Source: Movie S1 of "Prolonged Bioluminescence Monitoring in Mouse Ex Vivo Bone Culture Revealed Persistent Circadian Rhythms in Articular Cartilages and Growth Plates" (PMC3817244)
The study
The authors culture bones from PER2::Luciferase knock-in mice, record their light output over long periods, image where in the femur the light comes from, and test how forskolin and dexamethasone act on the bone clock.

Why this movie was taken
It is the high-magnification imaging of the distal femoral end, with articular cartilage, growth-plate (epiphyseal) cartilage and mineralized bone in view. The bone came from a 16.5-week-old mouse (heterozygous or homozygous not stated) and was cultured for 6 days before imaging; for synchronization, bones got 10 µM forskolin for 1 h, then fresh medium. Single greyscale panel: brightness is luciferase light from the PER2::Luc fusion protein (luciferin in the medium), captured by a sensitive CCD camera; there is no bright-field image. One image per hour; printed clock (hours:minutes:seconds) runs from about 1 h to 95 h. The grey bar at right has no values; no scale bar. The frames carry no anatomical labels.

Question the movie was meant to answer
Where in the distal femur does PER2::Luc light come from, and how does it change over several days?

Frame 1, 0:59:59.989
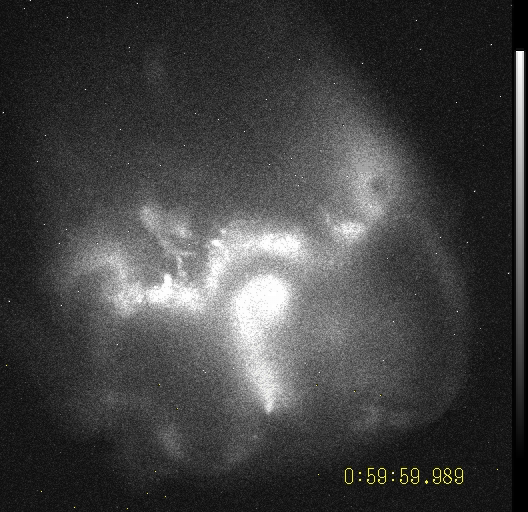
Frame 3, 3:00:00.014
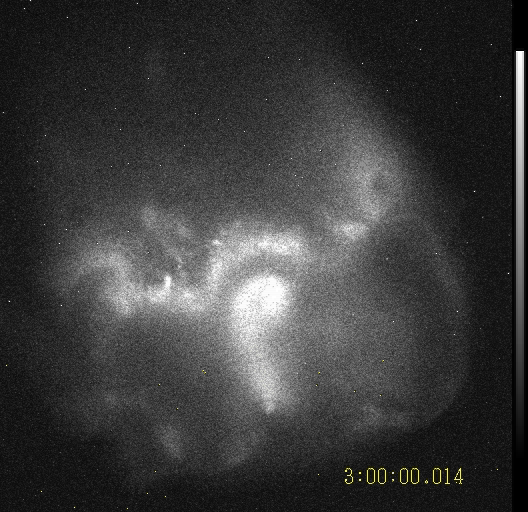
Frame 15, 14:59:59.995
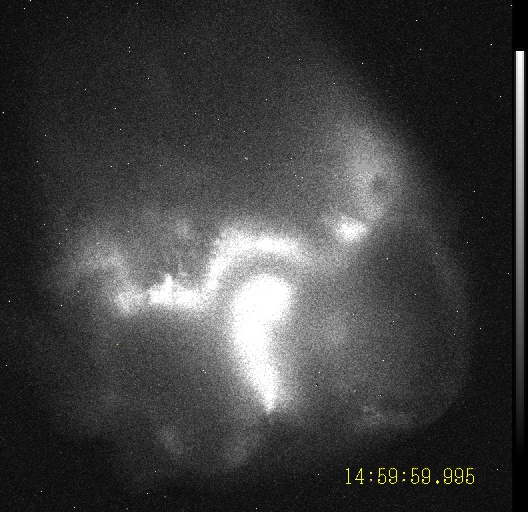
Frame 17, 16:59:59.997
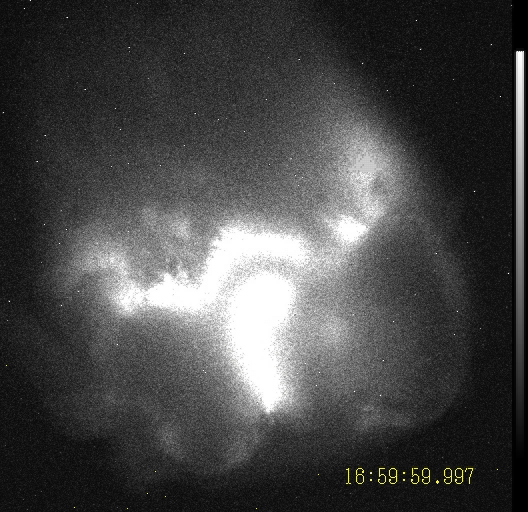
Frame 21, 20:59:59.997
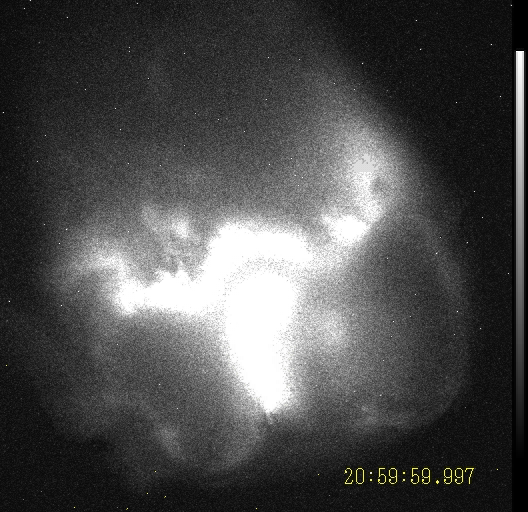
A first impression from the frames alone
The lit plate has a different shape when rising than when falling, suggesting a phase gradient across its thickness. Seen: at comparable overall brightness, the rising plate is a fairly thin, smooth, sharply bounded arch (frames 14-15, 41-42, 69-70). The falling plate is broader, fuzzier and beaded, with more light on its shaftward edge, knots and strands (frames 1, 28-30, 54-56, 79-81). Frame 1, with strong shaftward strands, resembles later falling frames rather than rising ones. A single waveform scaled up and down would look the same both ways. Inference: PER2 may rise first in one layer of the plate and persist later toward the metaphysis, so the lag noted for the knot and hooked spot may be part of an ordered gradient. Chondrocytes mature from resting to hypertrophic along this axis, so clock phase or PER2 stability could depend on maturation stage. Clipping and scattered light could create some of the difference, and zone identity is not shown.

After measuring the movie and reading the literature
Growth-plate clock runs early on one side
In two cultured mouse femurs, along 6 of 7 stretches of growth plate in the older bone and 4 of 7 in the younger, the daily PER2 light rhythm ran about half an hour to three hours earlier on the joint-facing side than on the shaft-facing side, so the lit plate looks different when brightening and when dimming.

What limits the claim comes first. The test that would decide the cause, zone markers in register with the light, cannot be run on these movies, and there are only two bones. The lag is also not everywhere: 6 of 7 plate segments in Movie S1 and 4 of 7 in Movie S2; the others show no consistent lag whichever side is called epiphyseal.

The reader noticed that the glowing plate looks thin and smooth when brightening but broad and beaded when dimming. The pixels bear this out. The bone does not move in S1. With rising and falling frames matched for plate brightness, the joint-facing band is dimmer and the shaft-facing beads brighter in 3 of 3 cycles, about twice the null between like frames. Clipping is worse in the rising frames, where it lowers the distal band, so it hides part of the effect. The beads are there all day; they stand out because their neighbours fade first.

Trough timing avoids the clipped peaks. At the arch the shaftward edge lags the ridge by 0.9-1.1 h, at the step by 0.4-1.0 h; two shaft strips differ by up to 0.25 h with no fixed sign.

Movie S2, a younger femur, is unclipped after frame 12. In its left and middle limbs the same side leads at all five extrema, by 0.9-3.1 h, unchanged after registration. In the left limb the timing changes almost smoothly from flank to flank. Peaks and troughs shift together, which baseline decay cannot do, and the lag does not grow steadily, so a constant offset is likelier than two periods.

The meaning is less certain. The axis matches chondrocyte maturation, but the S2 segments with a lag are those bordering an early zone that spreads into the central epiphysis, while metaphysis and shaft are late. Early and late neighbouring tissues joined by scattered light are therefore at least as good an account. S1 partly resists it, since there the plate ridge itself is earliest, yet S1 is not a simple ramp and its late light includes shaftward strands. Uneven oxygen, luciferin or forskolin access is untested.

The paper averages each plate into one trace (Fig 3). The nearest study opened, PMC4772627, also treats the plate as one region in the passages read. Ten searches found no phase comparison across the plate; two likely papers were not opened. I call the regional phase difference real in these two bones, its maturation cause an unproven and minority reading.

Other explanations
1. Neighbouring tissues with different phase, blurred together: an early central epiphyseal/intercondylar source and late metaphysis, shaft or strands. For: in S2 the four segments with a lag border the early central zone and the three without lie away from it or at its edge; the metaphysis and shaft are late; in S1 the late places are strands and beads shaftward of the plate. Against: in S1 the earliest line is the plate ridge itself, not the region distal to it, and in the S2 limbs the shift already runs through the ridge. About 55% as main contributor, now the leading account of where the gradient comes from.
2. Clipping or display scaling. S1 peaks clip heavily, but troughs do not, S2 is unclipped from frame 13, and clipping lowers the S1 ratio change. Under 3%.
3. Drift. S1 0.2 px or less. S2 distal end drifts up to 1.6 px, but the daily component is only 0.11-0.15 px and registration leaves lags unchanged. About 2%. Daily focus change not separately measured.
4. Glow from the hooked source: it lies distal of the arch and is late, so it would hide rather than make the lag; it may explain the later gap. Under 3%.
5. Uneven access of oxygen, luciferin or forskolin, setting phase or reporter turnover. For: central versus outer pattern in S2 is what an access difference could give. Against: nothing decisive; direction is the same in two bones. Untested, about 20%.

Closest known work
PMC4772627 (opened, passages read) is the nearest: PER2::Luc imaging of organ-cultured mouse femurs, growth plate (25.1-26.1 h) and fracture site each measured as one region, both shifted by PTH. Same reporter and tissue; in the passages read there is no phase comparison across the plate. Left as new: a within-plate phase difference and its cyclic shape change.
PMC3817244 (source, opened): whole-plate traces only.
PMC13592156 (opened, passages): fracture-clock review, no zone phase in the passages read.
PMC10646113 (opened; no match to growth plate, spatial, phase difference or zone).
Not opened: Okubo et al. on PTH and the femoral cartilage clock (a guessed PMC id was not in the open collection) and Takarada et al. on growth-plate clock genes; both known from memory, and either could hold zone data. Phase gradients within PER2::LUC tissue are known elsewhere, notably the SCN (established knowledge, not searched).

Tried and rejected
A plate-wide gradient: rejected, 4 of 7 segments in S2 and 6 of 7 in S1. Hook as part of the same ordered gradient: rejected; it lies distal to the plate and is late. A monotone ramp in S1: rejected. Baseline decay and drift as causes: rejected. Acrophase from the censored S1 fit is unreliable inside the hook (about two thirds of frames clipped) and not used. First S1 trough (about 8 h) left out: it follows forskolin and medium change and shows broad offsets. The proximal femur also shows phase differences, not pursued. My earlier draft measured only two S2 limbs, where the lag is strongest, and so overstated its reach.

